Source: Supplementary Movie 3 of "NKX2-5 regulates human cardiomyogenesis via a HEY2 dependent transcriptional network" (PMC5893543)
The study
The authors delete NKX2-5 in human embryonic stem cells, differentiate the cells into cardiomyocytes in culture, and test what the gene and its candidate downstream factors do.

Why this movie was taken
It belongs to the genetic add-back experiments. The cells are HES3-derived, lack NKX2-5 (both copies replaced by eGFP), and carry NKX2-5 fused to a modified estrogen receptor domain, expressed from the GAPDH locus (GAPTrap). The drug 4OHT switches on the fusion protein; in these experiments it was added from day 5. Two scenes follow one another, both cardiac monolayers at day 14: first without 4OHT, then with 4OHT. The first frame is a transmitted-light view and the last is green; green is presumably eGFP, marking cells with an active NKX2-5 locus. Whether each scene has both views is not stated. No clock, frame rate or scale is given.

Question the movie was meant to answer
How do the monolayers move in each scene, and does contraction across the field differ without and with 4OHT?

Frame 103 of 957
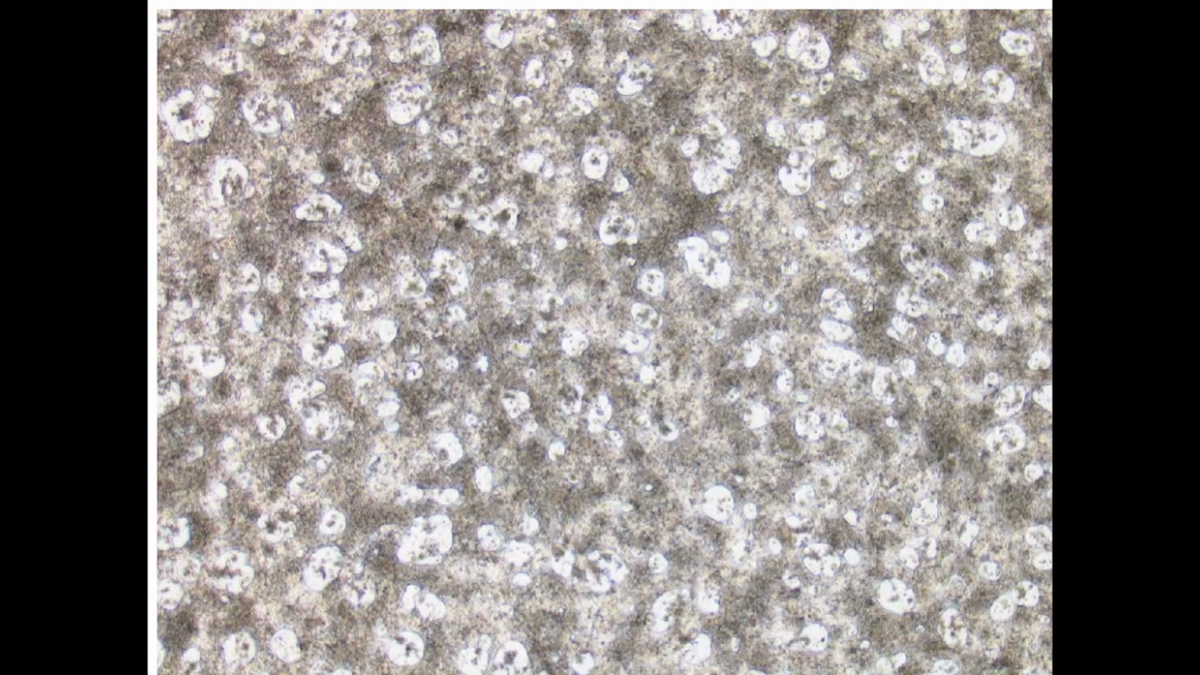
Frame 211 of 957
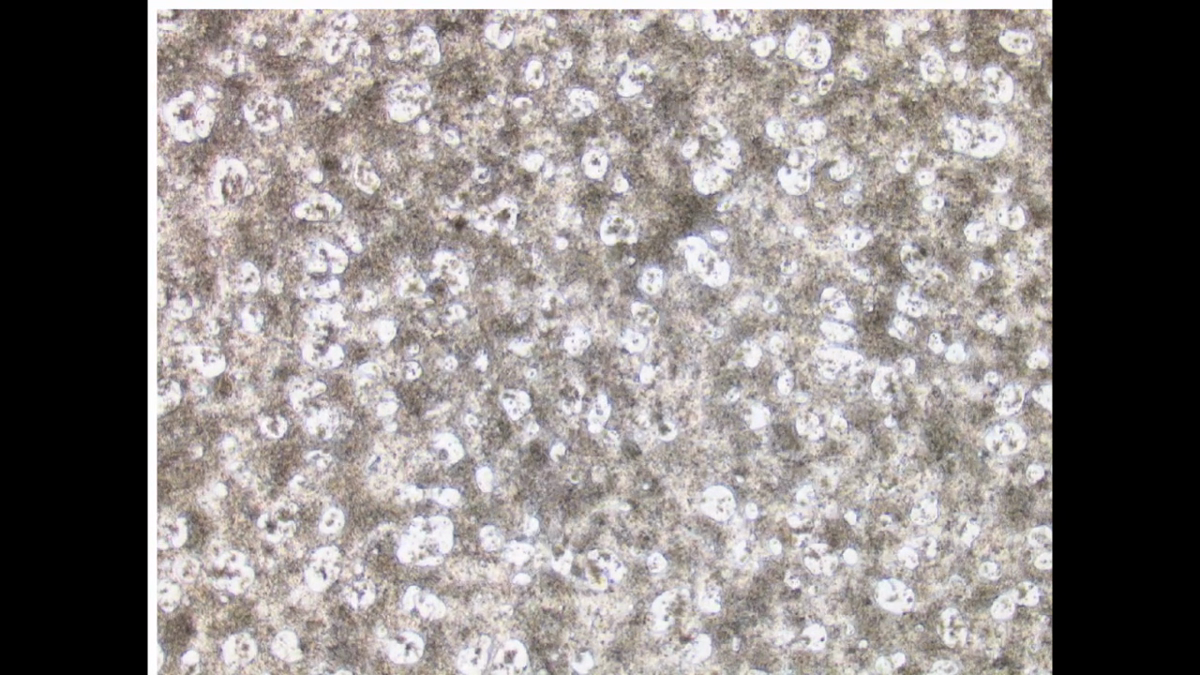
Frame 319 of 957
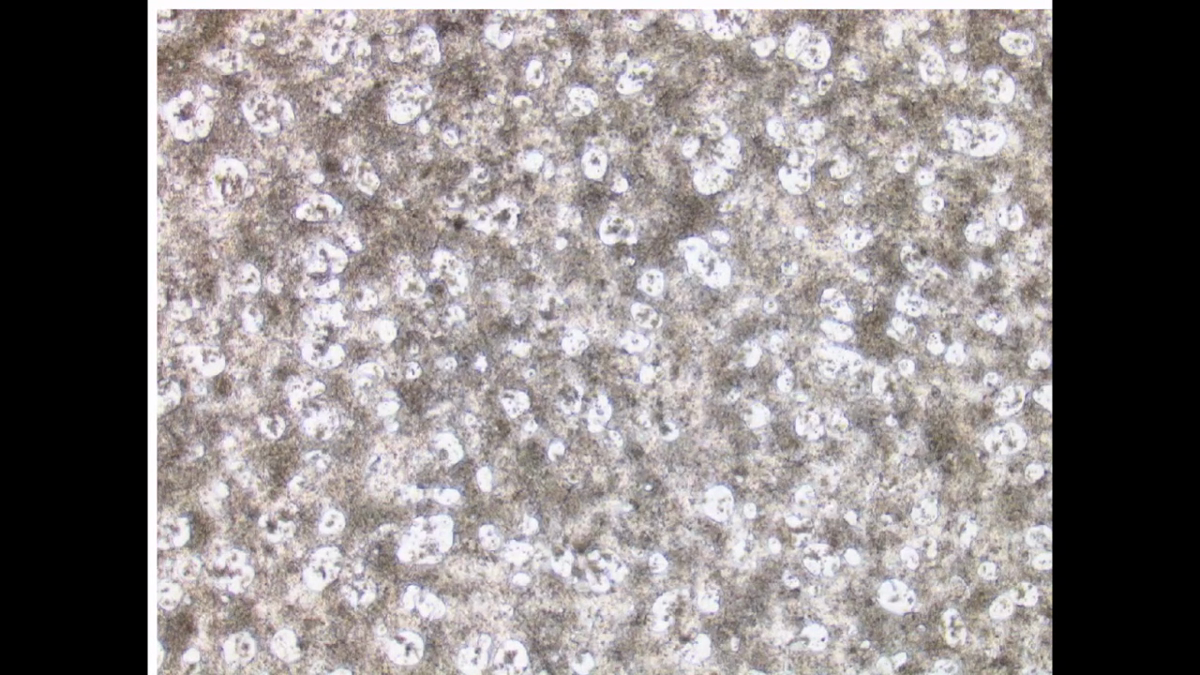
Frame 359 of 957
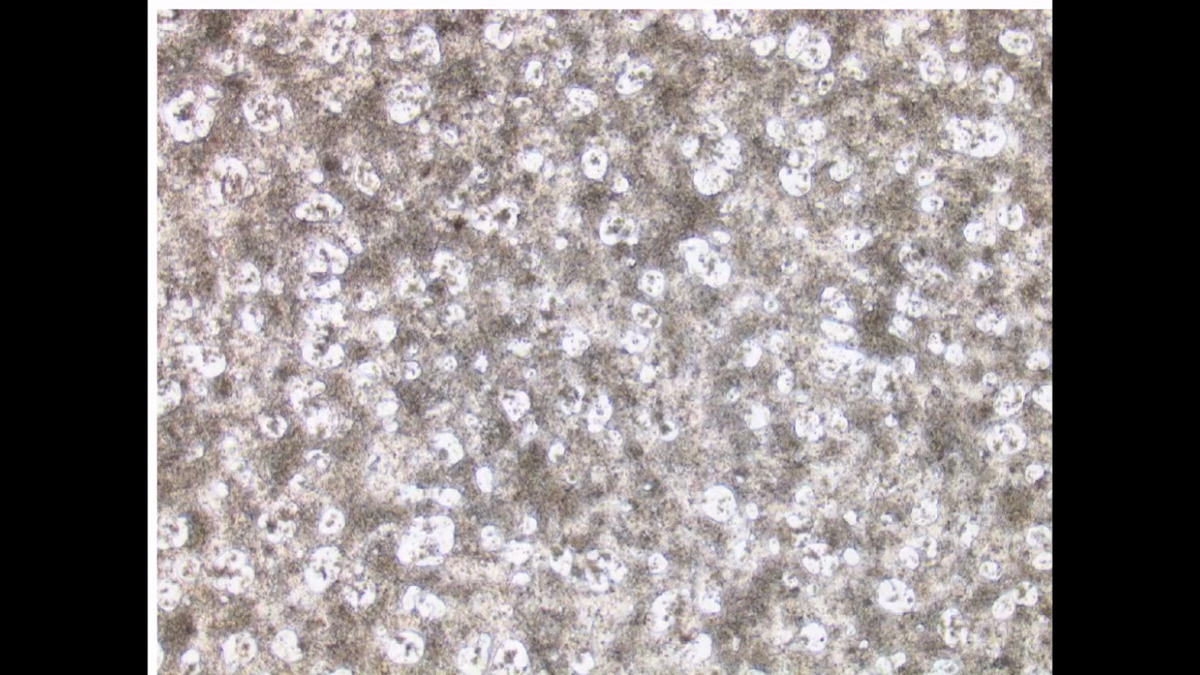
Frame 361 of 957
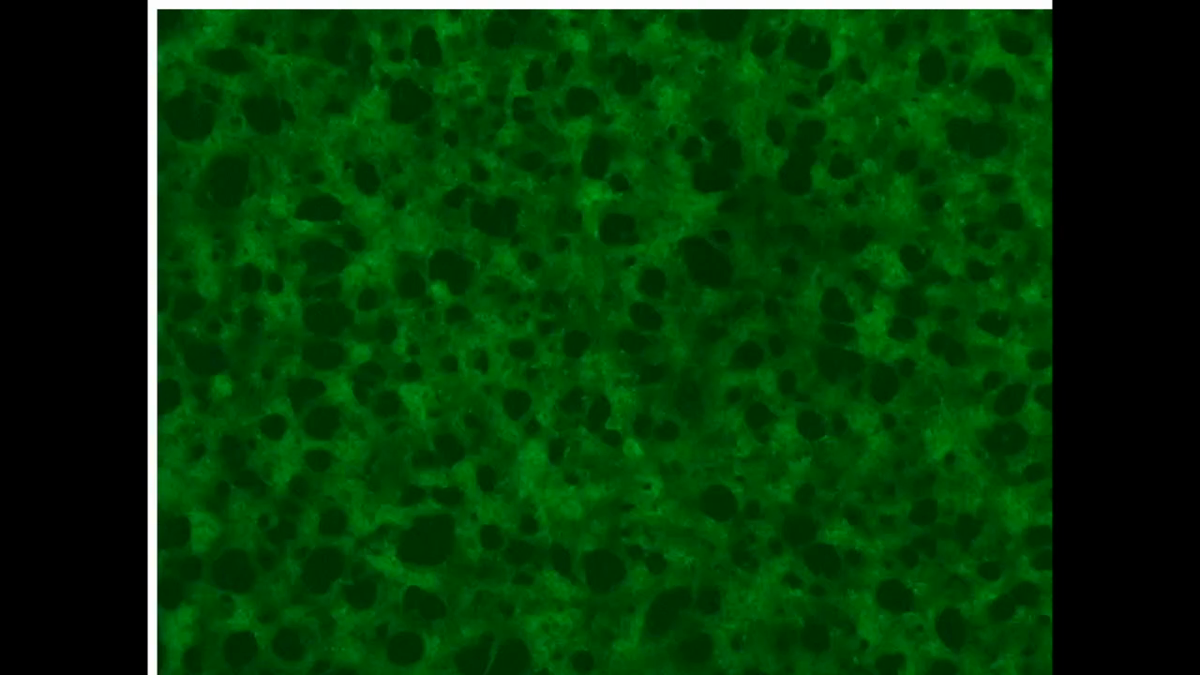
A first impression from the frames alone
The larger movement with 4OHT may reflect longer waves, not more shortening per cell. Seen, from the notes' measurements: gaps move about 0.2% of the field's width without drug and about 0.7% with it. Untreated fronts are short and broken, while treated fronts are long and about half a field apart. Known mechanics: in an attached sheet carrying a travelling wave, displacement adds up over the length that shortens together, so for the same local strain a longer wave moves tissue farther. Opposed neighbours also cancel each other's pull. Inference: part or all of the three- to four-fold gain could come from better ordering alone, with little change in sarcomere force. This questions the reading that NKX2-5 activity restores force.

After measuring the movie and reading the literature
Treated heart sheet shortens more, not just synchronously
In one pair of filmed heart-cell sheets, switching NKX2-5 back on made every sampled patch shorten more (about two and a half times more on average), so longer and better-ordered waves alone do not explain the larger movement; why each patch shortens more was not tested.

Pacing, single-cell and traction tests could not be run, and the one related movie gives a mixed answer, so the cause of the stronger shortening stays open. What can be tested is the reader's narrower claim: that longer waves, not more shortening per patch, explain the larger movement with 4OHT.

The observation is right. Median movement grows from 0.26% to 0.83% of the analysed width, and local wavelength from 250 to 529 px.

The explanation fails its own test for this pair of fields. Median peak contraction is 2.7-2.9% in 8 of 8 untreated beats and 6.8-7.0% in 7 of 7 treated beats; 48 of 48 treated blocks exceed the highest untreated block. Across methods the ratio runs from 2.1 (unfolded range, noise included) to about 3 (green). Known warps are recovered well at the measured wavelengths, but waves below 80 px are under-recovered, and treated tracking noise is 1.3-1.5 times higher.

At matched local wavelength the gap remains 2.5 fold in contraction and 5 fold in displacement. Inside the untreated sheet better order hardly raises strain; inside the treated sheet it goes with lower strain. A simple elastic model with equal drive predicts 1.2 fold displacement and 0.67 fold strain from ordering alone. The implied gain in drive relative to stiffness is 2.6-5.0 fold across settings. That is inference, since stiffness and adhesion were not measured.

Limits: each condition is one field, and the treated sheet beats 27% slower, so rate could contribute. In Movie 1 (eGFP/w vs null) only 15 of 32 eGFP/w blocks exceed the highest null block. Noise-corrected strain hardly differs there (0.97-1.10) although displacement does (1.7-1.8 fold). Ordering may matter more there, and the result should not be extended to NKX2-5 loss in general.

A side observation: the untreated sheet shows 11-15 interior phase singularities and the treated one none; 6-7 of 9-15 recur between halves. This is compatible with multiple re-entry, which is untested.

The paper uses Movie 3 only for synchronicity (Fig. 5h) and reports force only for null vs eGFP/w organoids; Supplementary Fig. 5 has no mechanics. A reviewer raised coupling versus force for organoids and it was left open. Beside PMC5893543, what is new is a local strain measurement in one add-back pair, supporting an expected mechanical gain.

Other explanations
1. Ordering or wavelength alone (the reader's idea). For: wavelength doubles, displacement per unit strain rises 1.8x, and Movie 1 shows more displacement with little fine-scale strain gain. Against: 48 of 48 blocks in Movie 3; matched-wavelength comparison; model strain falls with longer waves. About 5% as sole cause. As a contributor it is plausible: 1.8x descriptively, 0.8-1.6x of displacement in the model runs at 60-120 px.
2. Slower beating, giving fuller relaxation and calcium release. For: treated is 27% slower. Against: that seems small for a 2.5-fold change (inference). Untested without pacing; 25%.
3. Softer or less attached tissue with 4OHT. For: nulls express more smooth-muscle genes. Stiffness unmeasured; about 10%.
4. More or thicker muscle in the treated field, or field-to-field variation. One field each, so not excluded; about 10-15%.
5. Cell-scale disorder cancelling strain below resolution. Fine-scale phase agrees with smoothed phase at 0.89 untreated, 0.78 treated, against this rival. But waves of 40 px are recovered only by half, so finer disorder is not fully excluded; about 5-8%.
6. Tracking, focus or brightness artefact. Green agrees and warps are recovered; the upper half alone shows 2.4% vs 5.9%. Under 5% for the sign; the lower treated field may be inflated by blur.

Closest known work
Nearest: PMC5893543 (source, opened). Same: order restored by 4OHT; null organoid force 3.8x lower; coupling-versus-force doubt raised in review. Left as new: local strain in this one add-back pair, separated from wavelength.
PMC7511828 (opened in passages). Same: in human stem cell-derived heart sheets, disorganised contractions are said to reduce net movement. Differs: normal paced cells, no NKX2-5; no strain-versus-wavelength separation in the passages read.
PMC9299844 (opened in passages). Same: local motion in attached sheets depends on substrate and neighbours. Differs: normal cells, substrate stiffness.
PMC12371756 (opened in passages). Force and synchrony can separate: connexin 43 suppression raised force without a significant change in synchrony. Differs: 3D tissue, opposite manipulation.
PMC4452796 (abstract only): re-entry in rat monolayers depends on substrate.
PMC10487652 (abstract only): NKX2-5 knockout human cells, Purkinje-like.

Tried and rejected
Window-size bias against short waves: not enough to explain the gap at measured wavelengths, though waves under 80 px are under-recovered.
Folding bias from the less periodic untreated scene: rejected, unfolded beats give 2.5x.
Transmitted-light lensing or blur: green agrees, with less than one treated beat.
Phase singularities: the first count (18 vs 3) included edges; with edges removed it is 11-15 vs 0. The 'fixed spirals' idea is weakened, since half or more fail to recur at fine smoothing (7 of 9 recur at the coarsest).
'One common frequency': local frequencies in the untreated scene span 0.030-0.0336 (5th-95th percentile, a check's precursor), within the 0.0039 resolution, so exact locking is not shown.
Movie 1: mixed. A first run timed out.
Model displacement and strain as two independent confirmations: withdrawn, the attachment length ties them.

